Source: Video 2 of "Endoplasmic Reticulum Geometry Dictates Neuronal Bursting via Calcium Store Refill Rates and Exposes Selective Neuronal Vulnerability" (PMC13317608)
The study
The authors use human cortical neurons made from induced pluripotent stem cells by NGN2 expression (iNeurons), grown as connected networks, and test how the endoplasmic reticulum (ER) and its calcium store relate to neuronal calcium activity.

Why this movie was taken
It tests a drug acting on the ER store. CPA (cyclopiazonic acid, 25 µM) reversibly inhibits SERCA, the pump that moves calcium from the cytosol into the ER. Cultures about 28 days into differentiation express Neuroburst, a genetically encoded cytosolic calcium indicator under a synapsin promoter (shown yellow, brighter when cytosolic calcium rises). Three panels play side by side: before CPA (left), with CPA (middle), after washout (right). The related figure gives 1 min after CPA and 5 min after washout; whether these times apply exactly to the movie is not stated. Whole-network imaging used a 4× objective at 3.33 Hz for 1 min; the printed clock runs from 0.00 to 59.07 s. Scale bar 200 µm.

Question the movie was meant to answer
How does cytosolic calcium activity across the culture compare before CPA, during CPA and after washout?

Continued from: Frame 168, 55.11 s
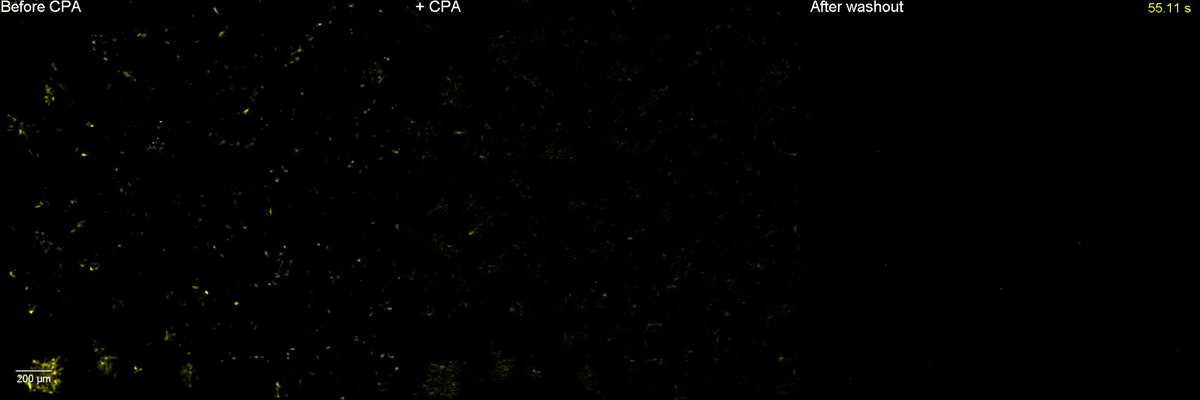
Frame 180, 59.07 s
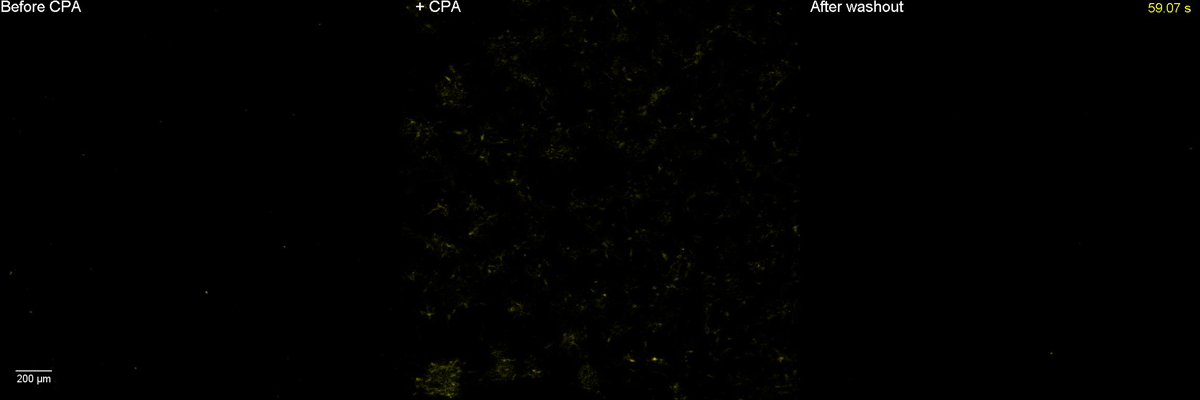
The CPA-treated network ends the recording with a slow, shared calcium rise, while the two drug-free networks rest between bursts. With SERCA inhibited, Neuroburst changes little until about 57 s, then climbs gradually in clumps and elongated processes across the culture, and a few cells become much brighter; about two thirds of the active sites rise together. This resembles the weak shared rise at 20.5–22.8 s, but is larger. Drug-free bursts gained far more within about 1 s, and even at 59.07 s the field-wide signal is only about one seventeenth of the strongest washed peak, so the bursts are gone while slow, weak shared changes persist. Weak, poorly synchronised firing is possible; store leak and store-operated entry could contribute. The widespread signal at 0 s may have been partly a similar event. The movie stops before showing whether a burst follows.

The untreated network returns to near rest, its clumps gone by about 57 s. The somata that dimmed little earlier now decline smoothly, which favours larger loads or slower clearance over continued firing. After washout, one soma brightens alone in the last second, without recruiting the network.

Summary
These iNeurons behave as a coupled excitatory network: most stay near resting calcium, then recruit one another into bursts, probably by recurrent glutamatergic firing that opens voltage-gated calcium channels. Each drug-free network fires three bursts in the minute: before CPA from about 14.6, 34.0 and 51.8 s, after washout from about 8.3, 28.1 and 46.5 s. Onsets are 17.7–19.4 s apart before CPA and 18.4–19.8 s apart after washout. Fibrous clumps appear first across about 2 mm of culture and bridging neurites fill in within about 1 s, with no resolved front. Calcium peaks about 1–1.4 s after onset and then clears everywhere, leaving isolated somata about 3 s after onset.

With CPA, no burst is seen. Widespread signal at 0 s fades within 1–3 s, partly as a glow that also leaves cell-free ground. Single cells then brighten separately over a dim, slowly rising background. Many clumps rise weakly together at 20.5–22.8 s and again from about 57 s to the end. Blocked ER uptake is the likely starting point, but the route from there to lost bursts is not visible. ER store sensing is one candidate: in hippocampal neurons, STIM1 deficiency lowers the frequency and amplitude of miniature excitatory currents (PMC13602489).

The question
Before CPA, calcium activity consists of strong synchronous bursts every 18–19 s or so; during CPA these are absent and activity is weak, slow and mostly scattered; after washout the bursts return in the same field with similar pattern and timing. The movie answers this clearly for the recorded field: compare the untreated peaks (about 15.8, 35.3 and 52.8 s), the washed peaks (about 9.6, 29.4 and 47.9 s), and the CPA panel at those times and at 22.8 and 59.07 s. Recovery is close but not shown to be complete: washed bursts last somewhat longer (half-width 2.0–2.3 s, against 1.6–1.9 s) although their final clearance is equally steep. Peaks decline within both drug-free recordings, probably through bleaching. The movie answers only partly how general or specific the effect is, with one minute per condition and no vehicle control. It does not measure ER calcium, firing or true resting calcium.

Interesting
1. The same clumps lead all six bursts before CPA and after washout. Dense wiring may make them initiators. The repeat is fairly certain; initiation is not, because overlapping neurites are easier to detect and the lead is only about 0.1–0.2 s, below the frame interval. Faster imaging normalised per cell, then silencing of individual clumps, would test it.

2. Under CPA, shared rises persist but are slow and reach only about one thirtieth to one seventeenth of a burst's field-wide signal, and many neurons stay dimly visible between them. This could be poorly synchronised firing, or store leak with store-operated entry. I am moderately sure of the rises and unsure of the cause. Simultaneous multielectrode recording, tetrodotoxin, store-operated channel blockers and an ER calcium indicator would separate these.

3. Somata peak about 0.2–0.4 s later than neurites and clear later, and a few hold calcium for seconds longer. Smaller membrane area per volume or different buffering and export could explain this. I am fairly sure of the order, less of its cause. High-magnification ratiometric imaging after matched stimulation, with and without CPA, would test SERCA's share.

